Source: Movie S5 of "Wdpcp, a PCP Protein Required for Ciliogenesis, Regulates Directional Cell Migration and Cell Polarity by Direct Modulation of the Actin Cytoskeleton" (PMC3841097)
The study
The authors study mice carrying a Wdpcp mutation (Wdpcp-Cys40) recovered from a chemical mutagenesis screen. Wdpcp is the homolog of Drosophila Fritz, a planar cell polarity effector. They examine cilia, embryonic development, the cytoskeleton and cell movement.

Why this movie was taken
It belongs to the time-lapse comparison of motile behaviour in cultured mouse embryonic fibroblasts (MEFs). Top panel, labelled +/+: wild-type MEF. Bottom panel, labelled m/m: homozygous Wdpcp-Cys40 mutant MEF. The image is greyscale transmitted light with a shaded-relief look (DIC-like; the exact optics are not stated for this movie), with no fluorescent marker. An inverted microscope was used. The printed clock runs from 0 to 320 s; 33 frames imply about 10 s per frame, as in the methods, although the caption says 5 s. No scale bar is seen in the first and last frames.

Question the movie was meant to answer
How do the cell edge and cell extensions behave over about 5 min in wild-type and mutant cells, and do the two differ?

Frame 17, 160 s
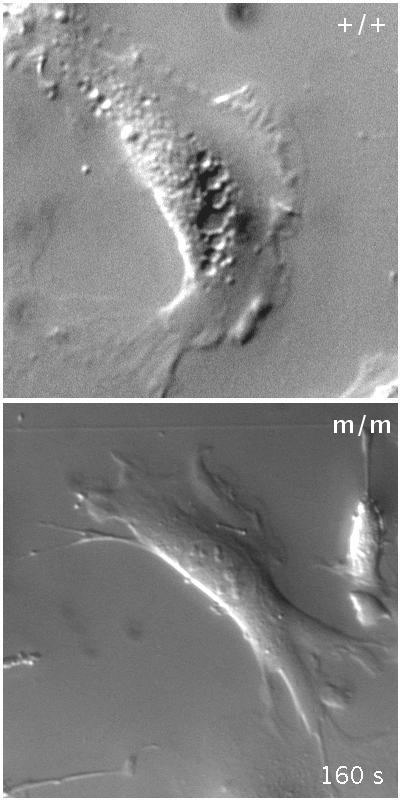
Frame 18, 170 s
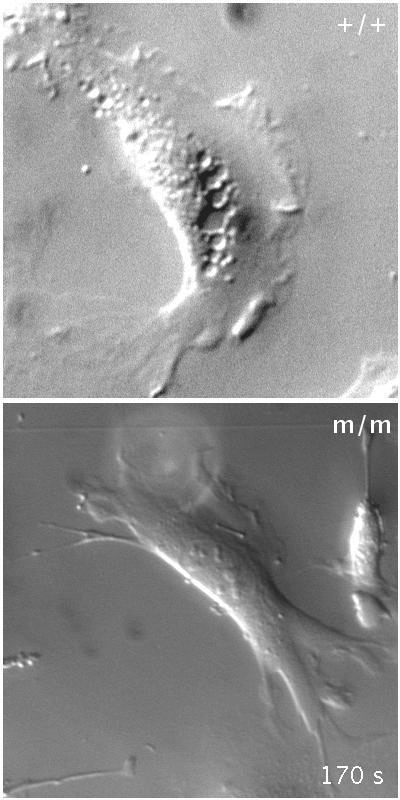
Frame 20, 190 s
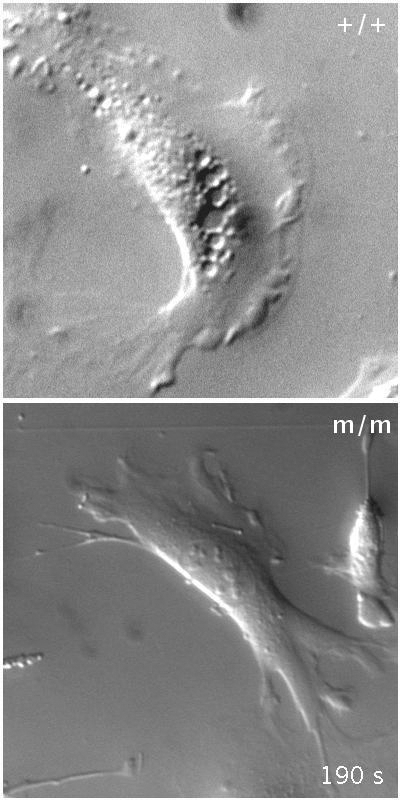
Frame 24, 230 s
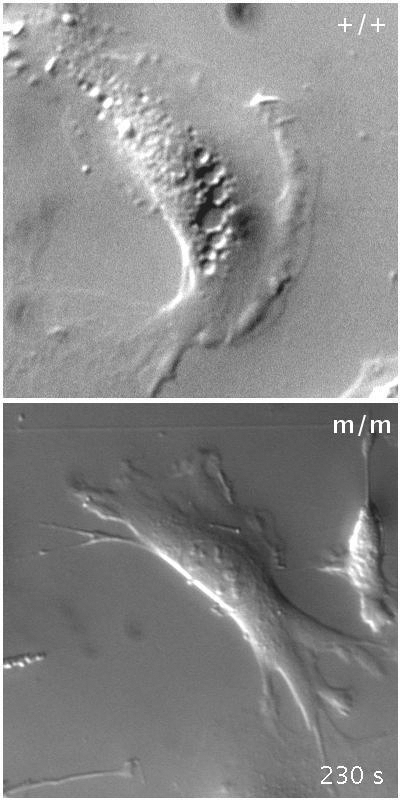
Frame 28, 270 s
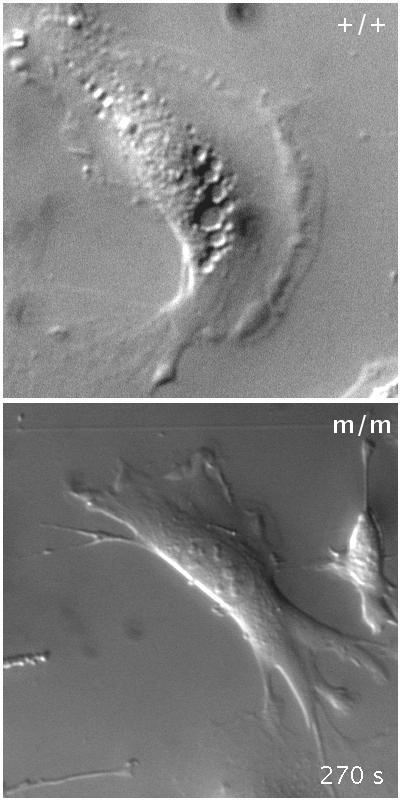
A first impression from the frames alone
Several changes cluster at about 160-230 s, as if the whole cell switches mechanical state. Seen: within about a minute the stalled convex rim begins to advance, folds appear on the formerly taut concave flank (about 180 s), the lower concave edge looks split into parallel lines, and the steep body relief softens. These sites are on opposite sides of the cell, so a purely local change at one ruffle does not readily explain them all. Inference: a fall in global contractility or membrane tension, or a global rise in Rac activity, could release spreading on both flanks. With one cell, coincidence remains possible.

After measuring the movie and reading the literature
One edge shifts; no whole-cell switch shown
In the single normal mouse cell filmed, ruffles along one edge slow or turn outward at about 2 to 3 minutes, but the opposite edge does not change at that moment and the body flattens gradually, so a whole-cell switch is not shown.

First, what could not be tested: the paper offers one wild-type fibroblast and one possible event, with no measure of tension, traction, Rac, myosin or adhesion. The tests that could be run did not support a switch of the whole cell at 160-230 s.

Along the convex rim something coordinated does happen. Ruffles drift inward for two minutes, then stop or turn outward. All 8 measured strips move more outward at 120-200 s than at other times, and the best window begins at 140 s (corrected p about 0.004-0.007). In the claimed window it is 6 of 8, p=0.059. Neighbouring strips share ruffles, and three sparse subsets are not significant, so this is one event rather than eight. A thin lip grows past the ruffles at mostly about 1.2 um/min. Its onset falls within 160-230 s in only 4 of 11 sectors, but within 110-180 s in 8 of 11. The first reader was thus right about a rim change, though it starts earlier and not everywhere after a stall.

The opposite flank does not join in detectably. Small folds at 180-220 s are real, but flank drift is unchanged when the rim shifts (p=0.86) and does not follow the rim in time (correlation -0.29). Against my reading, the upper flank edge was fastest over 70-200 s, overlapping the rim change although starting about a minute sooner. The clear flank lamella appears only at 260-280 s.

The lower edge was already split at 20, 60, 100 and 120 s. Body relief falls from the first minute; a break added at its best place, 60 s, hardly helps, whereas planted breaks are readily found. Slightly more than an even share of the fall lies in the window, and vesicle texture bends near 210 s; both lean mildly towards the claim. Focus and drift do not explain these trends.

The best reading is an ordinary edge transition on one side of a slowly flattening cell, with the other side timed separately. Its cause is untested. Local change from retrograde flow to advance at new adhesions is published in spreading fibroblasts (PMC2535565), so nothing general remains new. The source paper shows this cell in Fig 9A-D, up to 160 s and only for ruffling. Edge-velocity maps of both flanks in several cells from the 30-min recordings named in Methods would decide whether a weak shared influence exists.

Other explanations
(a) Whole-cell fall in contractility or tension, or rise in Rac: about 10%. For: rim change, overlapping but earlier L150 speeding, vesicle bend. Against: flank drift p=0.86, rim-flank correlation -0.29, no relief break, gap pre-dates the window.
(b) Unrelated local ruffles with no coordination even within the rim: about 10%. For: sparse sectors p=0.91, 0.11, 0.33; onset clustering p=0.23 on the narrow range. Against: 8 of 8 strips, corrected p=0.004-0.007.
(c) Activity travelling down the rim: about 6%. For: rho 0.53. Against: p=0.09; sectors at y=270-290 start at 120-130 s.
(d) Focus, drift or illumination artefact: about 4%. For: large brightness jumps and clipping at 50-100 s, which hide flank detail. Against: fixed spot stable, drift <=0.5 px, mark motion -0.07 px/step.

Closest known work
Nearest: PMC2535565 (opened at passages). Spreading fibroblasts: new adhesions slow retrograde flow locally, the lamellum boundary advances, and the lamellipodium may ruffle, withdraw and regrow. Same: inward movement gives way to boundary advance and a new lip. Differs: adhesions imaged there; here only relief contrast. Left as new: nothing general, only that one filmed cell shows it along about 20 um of edge.
PMC2581916 (opened at passages): limited sections of the periphery change edge behaviour abruptly between spreading phases, and activity moves laterally at 0.38-1.5 um/s. Same: edge sections switch. Differs: freshly plated cells, many cells, traction measured.
PMC4766498 (opened at passages): PDGF gives an almost isotropic protrusion burst; Y-27632 gives protrusion by lowering contractility. Same as the first reader's mechanism; differs in having a stimulus.
PMC7380942 (opened at passages): Rac1/Rho waves linking front and rear. Differs: GTPases measured; no front-rear coupling is shown here.

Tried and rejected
First front tracing locked onto ruffles or a fixed mark at y=210, 275, 300, 330; replaced by finer sectors with hand-set ends. My earlier wording "out of step" for the rim was too strong: a check shows 8 of 11 onsets within 110-180 s, and checks show shared ruffle drift, so I narrowed it to rim against rest of cell. Threshold edge positions on most of the flank jump with folds and clipping; only L150 and drift were used. The flank drift test may miss faint folds: its positive control was planted on the rim only, so its negative result is weaker. A check stopped on an error after the onset test; the remainder was rerun in a check. The p-values treat strips as independent, which neighbours are not. The second wild-type cell is too little in view.

